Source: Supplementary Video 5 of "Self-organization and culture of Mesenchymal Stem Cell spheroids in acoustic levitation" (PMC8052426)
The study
The authors hold human mesenchymal stem cells (MSCs, from adipose tissue) in acoustic levitation for 24 h in a perfused PDMS chip. A roughly 2 MHz ultrasonic transducer traps suspended cells at several stacked pressure nodes, and the cells are then examined.

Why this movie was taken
It shows the Matlab image analysis used to measure the cell aggregates. Left: side view of the cavity from a USB digital microscope, no fluorescent marker; boxes are the regions of interest, one per aggregate, set by hand at first and then updated automatically from an ellipse fit to the previous image. The yellow box appears to mark the aggregate shown enlarged at top centre, with orange (radial, width) and purple (axial, height) section lines. Small plots show the intensity profiles along these lines and the 70% threshold. Bottom graph: width and height in pixels against time in hours. Images were analysed at 1-min steps; the movie's frame interval and a micrometre scale are not given.

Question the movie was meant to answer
How do the axial and radial dimensions of each levitated aggregate behave over about 24 h?

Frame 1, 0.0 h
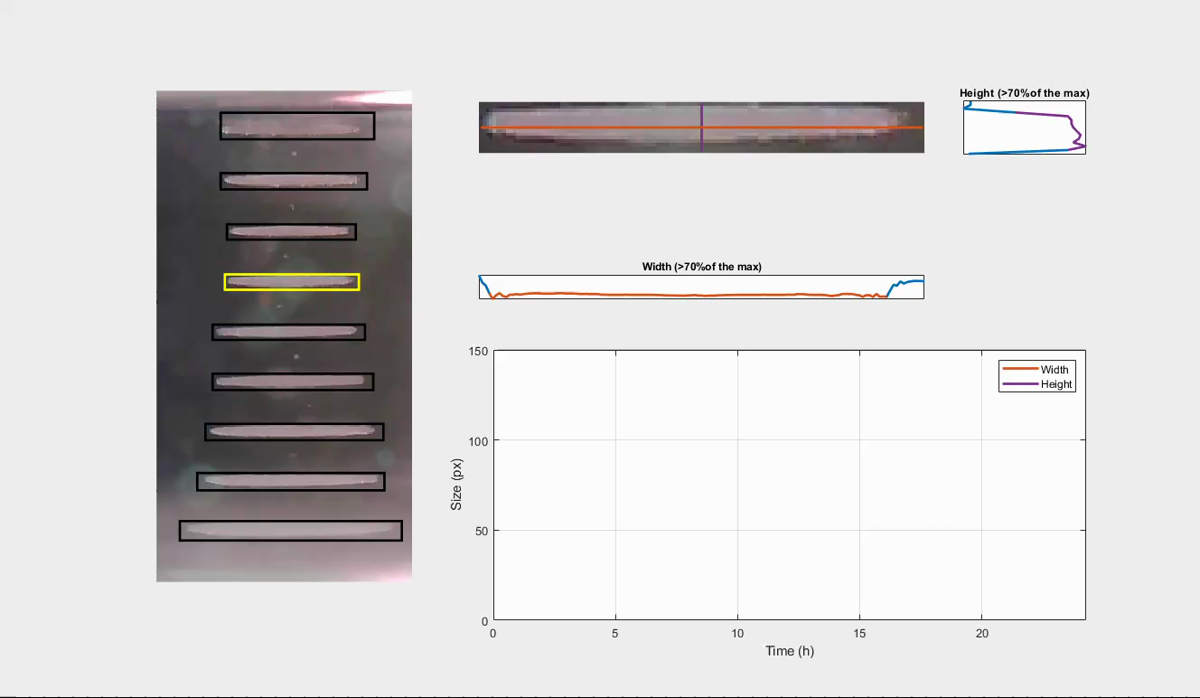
Human MSCs hang in culture medium here with nothing solid to grip, held only by sound. The standing wave's axial radiation force drives suspended cells into pressure nodes about half a wavelength apart, roughly 0.37 mm at 2 MHz. Weaker radial forces and cell-to-cell acoustic attraction gather them within each node. Perfusion is there to keep them supplied over the day.

MSCs are normally anchorage-dependent. In other suspension cultures, deprived of a substrate, they bind one another through integrin-matrix contacts and cadherins, then pull with actomyosin until the aggregate compacts and rounds. The experiment asks whether levitated cells do this: self-driven contraction should shorten the radial dimension and thicken the axial one, whereas a passive layer should keep the shape the field imposes.

At time zero the cells are in nine stacked layers, seen edge-on as pale, thin bands several times wider than tall, probably discs. The lowest layer is broadest and the third from the top among the narrowest, so cell number probably differs between nodes. The enlarged layer is nearly uniform along its length with slightly ragged ends, as expected of cells collected but not yet visibly rounded. Adhesion itself cannot be resolved, and no size history has been plotted yet.

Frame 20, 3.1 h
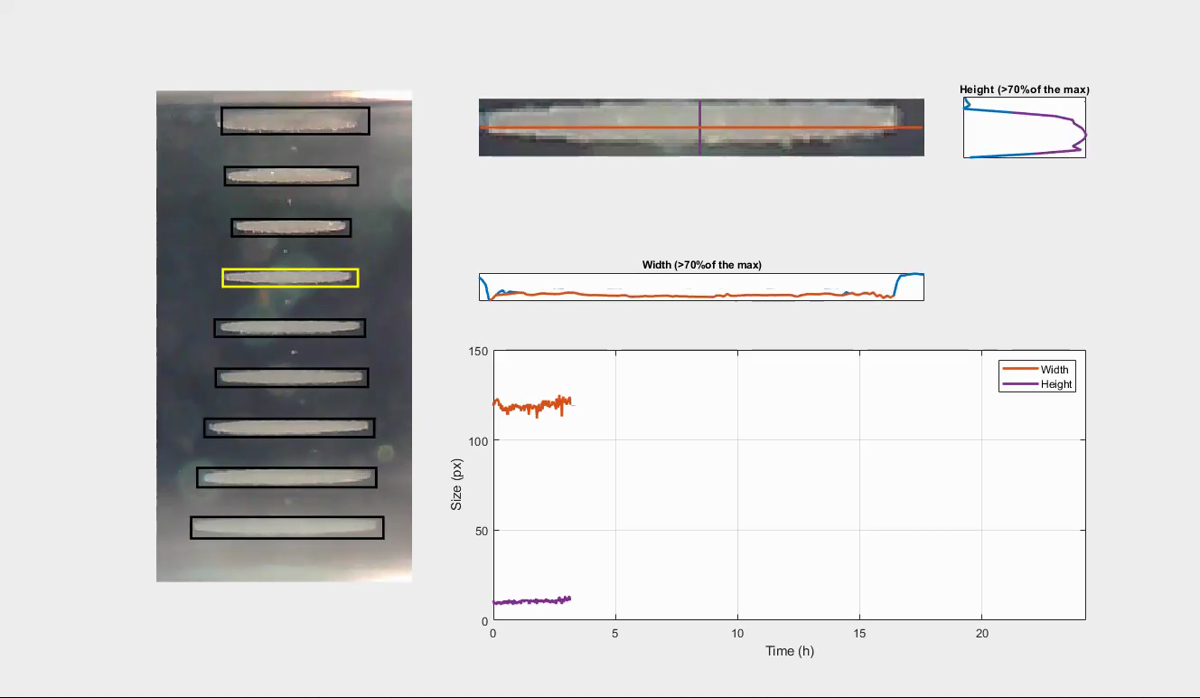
In the first three hours the MSCs stay as flat layers in their nodes, with no collapse into spheroids. The measured layer dips in width from about 122 to 118 px within the first hour, then drifts back to about 120, while its height creeps from roughly 10 to 12 px. That gain is only one or two pixels, so it is at best a hint of thickening.

Some neighbours do narrow modestly: the lowest layer has lost roughly a tenth of its breadth, and the second and third from the top have also shortened. This could be passive packing, as radial and cell-to-cell acoustic forces draw loose cells inward, or the first cell-cell adhesion. The movie cannot separate them.

If the cells are self-organising, they are probably still in a lag. In other suspension cultures, cells first bind through integrins and cadherins, and strong actomyosin compaction follows over hours. Unchanged occupancy of all nine nodes shows the acoustic trap is holding meanwhile.

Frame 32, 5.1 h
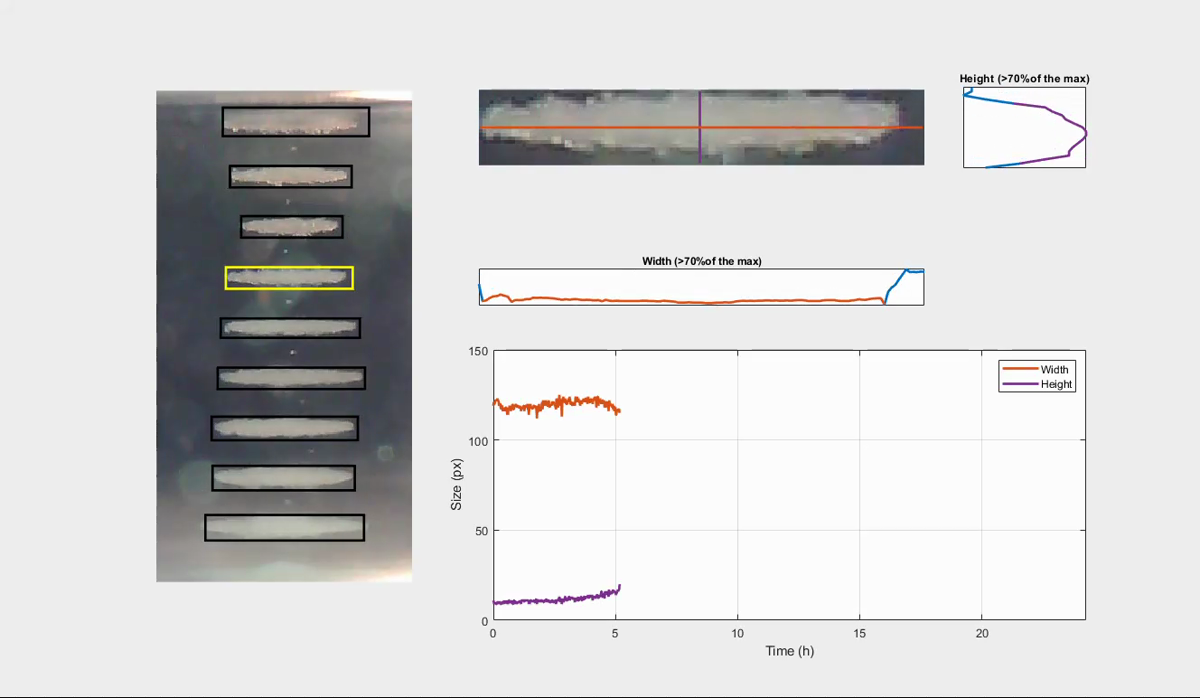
The MSCs now seem to be leaving the lag and starting to pull their layers together, and the lowest go first. From a little after 4 h the three lowest layers narrow, losing roughly 12 to 17% of their breadth since 3.1 h. The third from the top loses a similar share, while the top one barely changes. The lowest layers are also the broadest, so either cell number or place in the chamber could give them their lead.

The measured layer thickens first, from about 12 to 16 or 18 px and fastest after 4 h. Its width holds near 122 px until roughly 4.5 h, then slips to about 116.

Thickening pushes cells away from the nodal plane, against the axial force that flattens them. A weakening trap could also thicken layers, but should let them spread rather than narrow. Together the two changes favour cell-driven contraction, probably actomyosin tension transmitted through new cell-cell contacts, though neither is visible here. The upper and lower faces have become ragged, perhaps as cells pile over one another. Thickness outpacing width might also reflect shortening along the line of sight, which this view misses.

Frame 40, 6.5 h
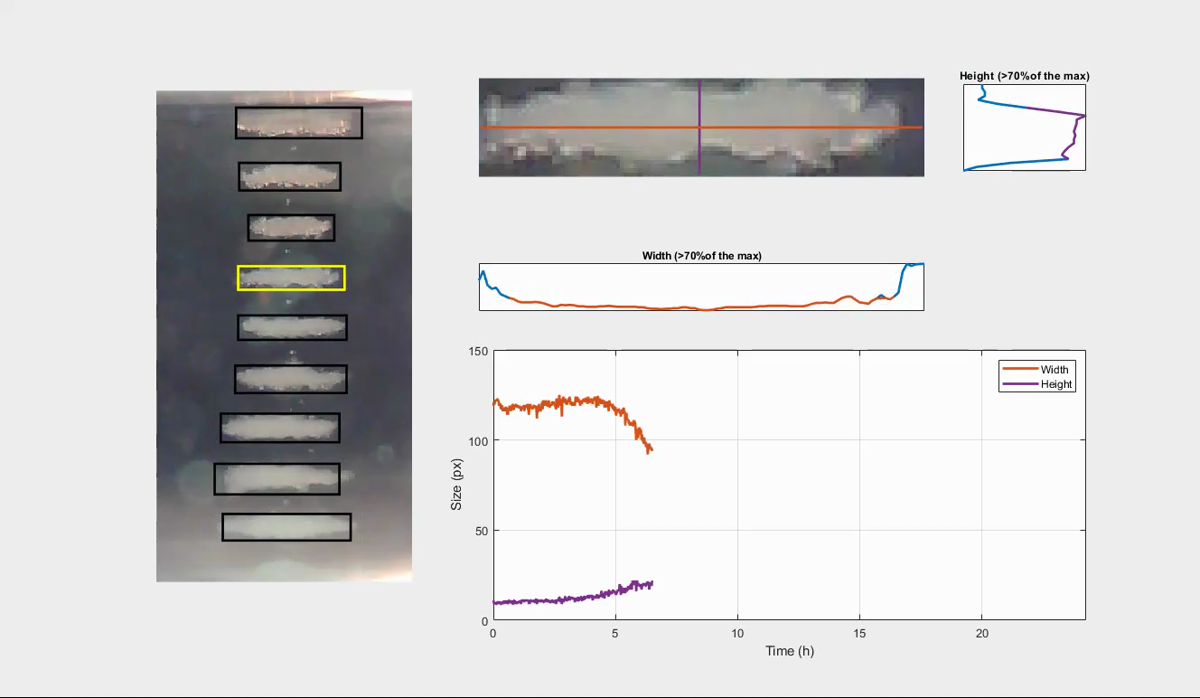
The MSC layers are now contracting in earnest, and inward pull has overtaken thickening. The measured layer narrows from about 116 to 95 px in 1.4 h, after nearly five hours at an almost steady width, while its height rises to about 20 px by 5.8 h and then nearly levels off. All nine layers shorten, including the top one that had lagged.

The long delay before acceleration fits cells that first had to build adhesions, then could transmit actomyosin tension across the whole sheet. A steady acoustic field alone would not readily explain that timing, although a shared change in the field could also affect every node, and the movie cannot exclude it.

If the layer is a disc shrinking equally all round, constant volume would require more thickening than is measured, so the cells may also be packing more tightly. The threshold and uneven edges make this tentative. The lumpy outline suggests regions contracting unevenly; the aggregate remains over four times wider than tall, far from a spheroid.

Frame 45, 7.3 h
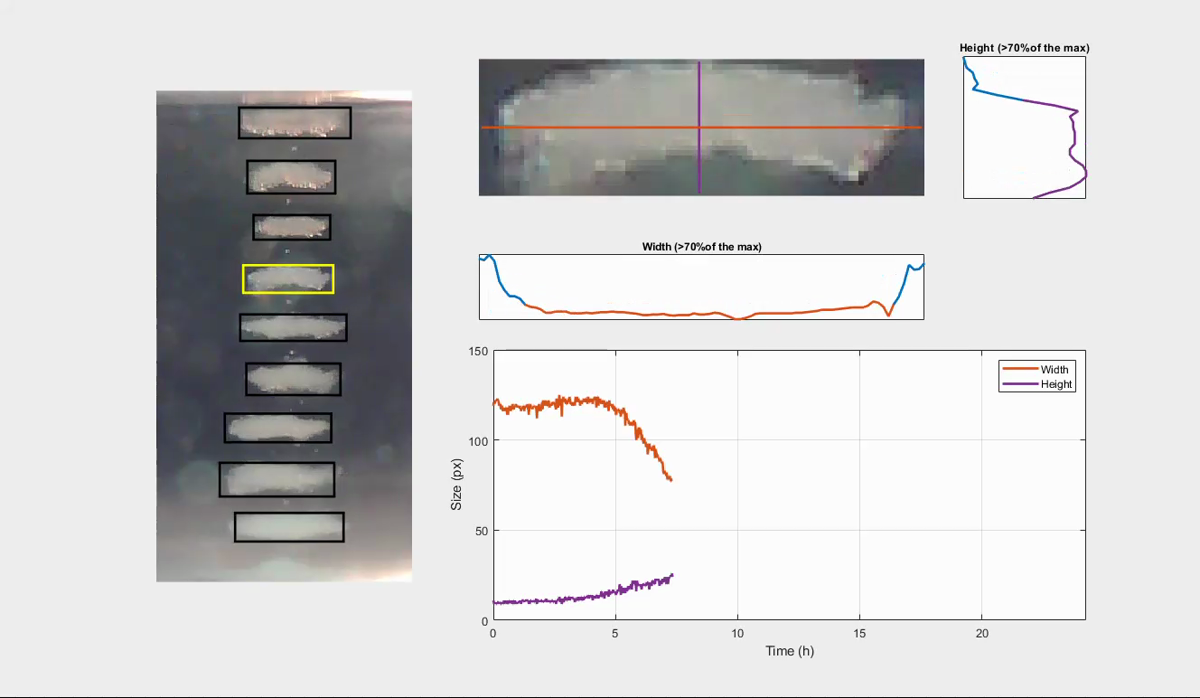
The MSC sheet now behaves as one connected, contracting tissue, because it bends as it shrinks. The measured aggregate narrows from about 95 to 78 px in 0.8 h, faster than before, and goes from nearly five to about three times wider than tall. Late in the interval its underside becomes concave and both ends droop, forming an arch. Loosely packed cells would not readily hold such a curve, so cell-cell contacts are probably carrying tension across the sheet. Stronger contraction on the lower face could curl it that way, although uneven acoustic force or the weight of the ends could also contribute.

Height resumes rising, to about 25 px, but the drooping ends probably exaggerate the last step, since the middle is visibly thinner than the whole arch.

Most neighbours also narrow, while the one just below barely changes. That uneven pace weakens, without excluding, a shared field change as the cause, and fits each sheet contracting at its own rate.

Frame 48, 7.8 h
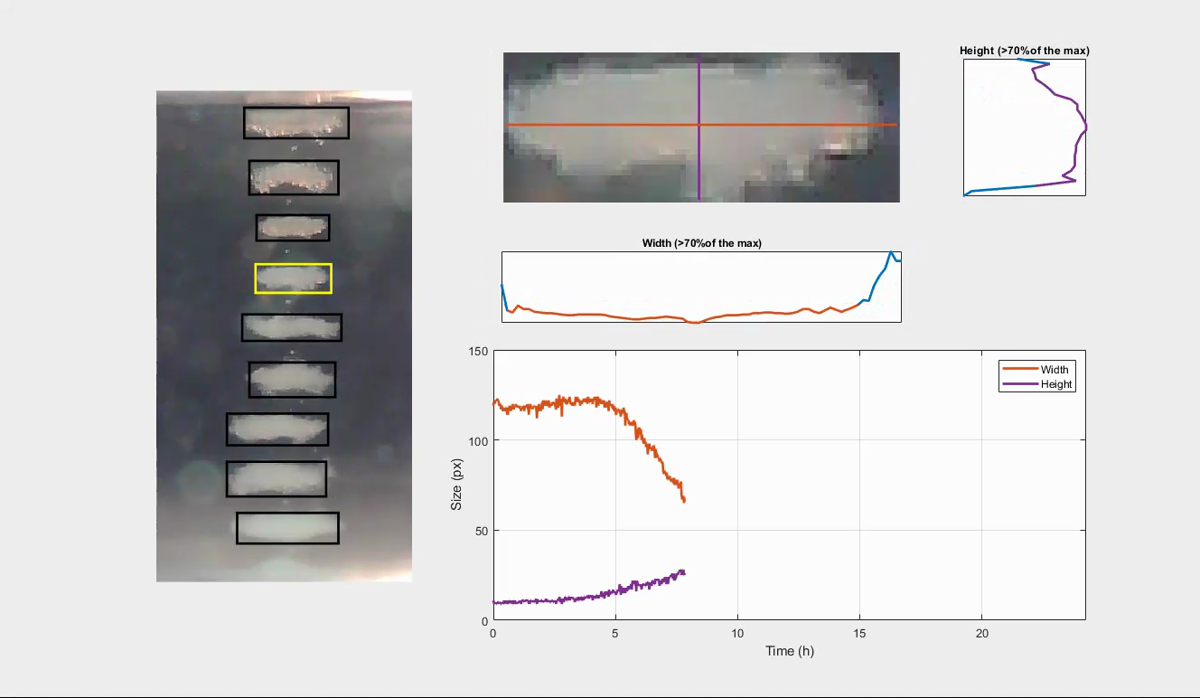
The bent MSC aggregate now turns about its vertical axis, so this half hour shows it from a new side more than it shows new contraction. The lobe hanging from one end of the arch creeps inward along the underside until 7.6 h. By 7.8 h it lies beneath the middle, while the whole outline has changed and the hollow has gone from view. A lobe crossing the face this way, with every margin changing at once, is what a rotating rigid body would show; cells folding the sheet shut would have to move that mass across the aggregate within minutes.

Its width holds near 75 px, then drops abruptly to about 66, while height gains only a pixel or two, to about 26 to 27. The sudden drop is therefore probably a narrower side swinging into view, which means the aggregate was not round from above. That it turns as one piece supports real cohesion between its cells. An uneven body in a sound field can be turned by acoustic torque, streaming or perfusion flow, and nothing here separates them.

The second aggregate from the top now arches as well while hardly narrowing, so bending is not peculiar to one node. Most others continue to shrink modestly.

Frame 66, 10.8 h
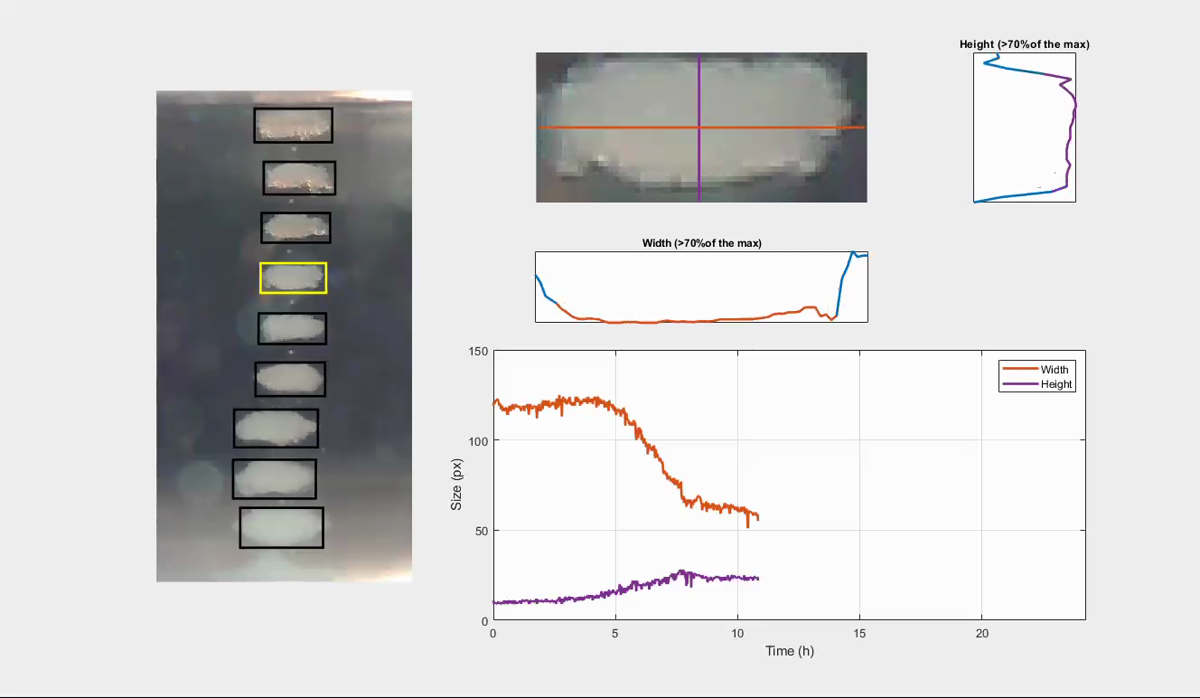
The MSC aggregate passes from rapid contraction to slow consolidation, after first finishing its turn. The hanging lobe travels on from beneath the middle to the opposite end by about 8.4 h, so the width wavering between 65 and 68 px in that time is partly a change of view. It then settles around 62 px and slips to about 57 by 10.8 h. Height falls from about 27 to 23 px by 9 h and then holds, so the 7.8 h peak partly reflected the hanging lobe. The lobe stays at the margin and shrinks into a gently convex underside, as expected when cohesive cells rearrange under surface tension.

If the aggregate is roughly round from above, its volume has fallen by more than half since 5 h, so the cells are probably packing more tightly; shedding is not evident. The turn shows that it was not fully round, which makes that figure rough. At roughly 2.5 times wider than tall, it is compact but still oblate. Its contractile tension may be nearing balance with cell crowding and the flattening axial force.

The slower neighbours catch up: the aggregate just below narrows by about a third and the top one by about a quarter, while the lowest three remain broadest. All have contracted within a few hours of one another. That fits a shared program started by the same handling and run at slightly different paces, though a common change in medium or field could also set the timing.

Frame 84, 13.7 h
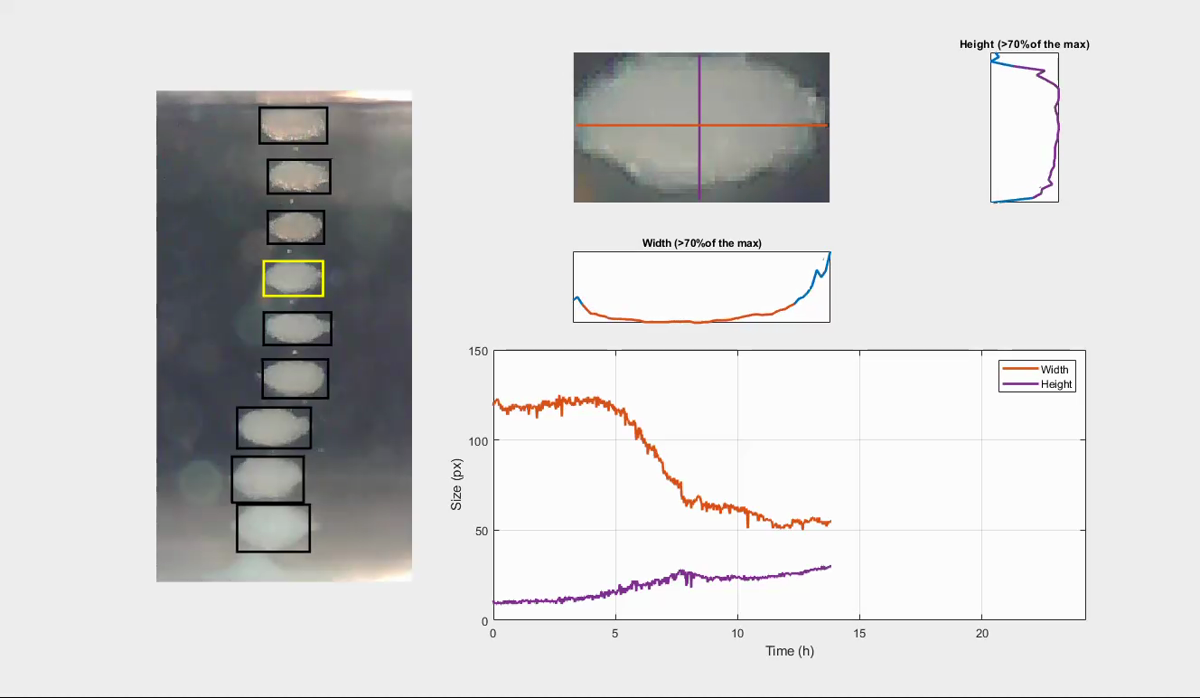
The MSC aggregate is rounding up again, now by redistributing tissue rather than simply shrinking inward. Its width falls from about 57 to 51 px by 12 h, then recovers slightly and holds near 55, while its height climbs steadily from 23 to 30 px. The blunt-ended slab becomes a lens, thick in the middle and tapered at both ends, now about 1.8 times wider than tall.

This renewed thickening shows that the plateau I read as a possible force balance was only a pause. Cells probably move from the corners toward the upper and lower faces, as cortical tension and adhesion minimise exposed surface, working against the axial force. Tapering lets height rise at steady width without added volume: if the aggregate is round from above, its volume hardly changes over these three hours, so growth need not be invoked. The small rebound in width may be a slight turn, since a little knob comes into view at one margin around 12 to 13 h.

Most neighbours take similar elliptical outlines; the lowest two narrow and thicken clearly. The one just below the measured aggregate thickens too but broadens slightly, with a spur at one side, so it may also have turned.

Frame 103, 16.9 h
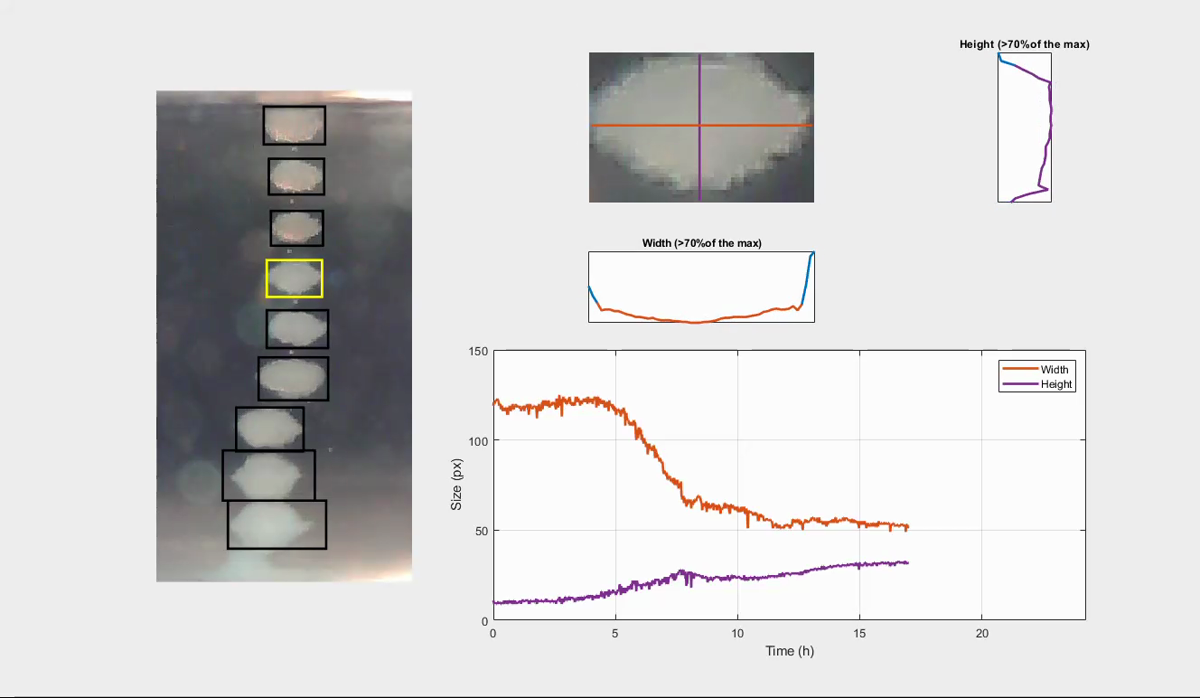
The MSC aggregates are still rounding, but slowly, as if tissue tension is nearing balance with whatever resists it. The measured aggregate thickens from about 30 to 31 px by roughly 15 h and creeps to about 32 by 16.9 h. Its width stays near 55 px until about 15 h, before easing to 52. It is now about 1.6 times wider than tall.

Its outline sharpens into a lozenge, deep in the middle with pointed margins, and several neighbours, most clearly the lowest two, take the same form. A freely relaxing, liquid-like aggregate should blunt such points. Their persistence suggests that the axial force still holds rim cells in the nodal plane, or that matrix and crowding have made the tissue too stiff to flow, though neither can be seen here. Since the 9 h plateau proved only a pause, this one may too.

The lowest two, which began with the most tissue, thicken by about a fifth. They now nearly span the half-wavelength between their nodes, and the dark gap separating their facing poles almost closes. Large aggregates could thus come within reach of cell contact across nodes. The larger boxes around them reflect the automatic fit and exaggerate the change.

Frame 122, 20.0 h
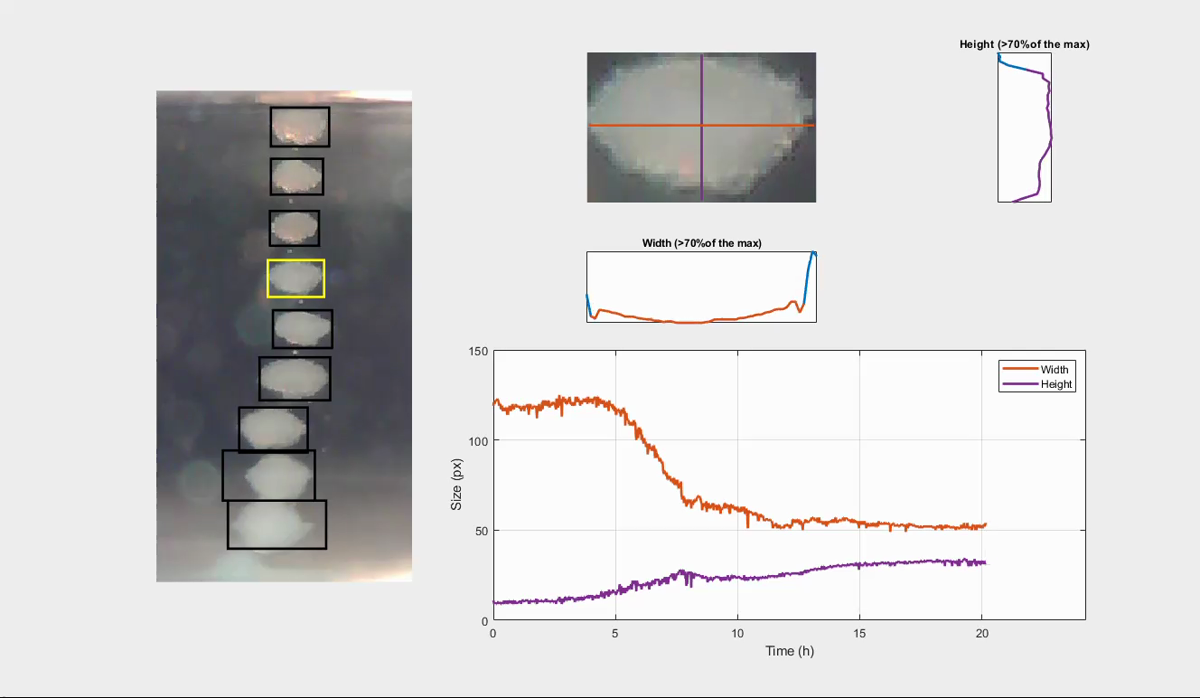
The measured MSC aggregate has nearly stopped changing shape, probably because inward tissue tension is now matched by cell crowding, matrix stiffness and the axial force that flattens it. It eases from about 52 to 51 px wide and ends near 52 to 53, while its height hovers around 32 px, so it stays about 1.6 times wider than tall. During the earlier pause around 9 to 11 h its width was still falling. Now both dimensions hold for about three hours, which makes a balance more convincing, though not proof that its cells are inactive.

Its margins look slightly blunter, perhaps from slow rearrangement, but pixel-scale edges and possible rotation make this uncertain. The lowest aggregate keeps a pointed margin, so rounding remains incomplete.

The lowest two aggregates now appear to touch: the gap between their facing poles fills to nearly the paleness of tissue. Cells may be bridging two nodes, although blur at this scale cannot tell contact from a very narrow gap. Meanwhile the second lowest slides sideways by roughly 60 µm, mostly after 19 h, without visibly breaking apart, and the one below the measured aggregate drifts a little too. Cohesive bodies held tightly along the axis but more weakly in the radial direction would move this way; flow or slight field changes could push them, and a contact could pull.

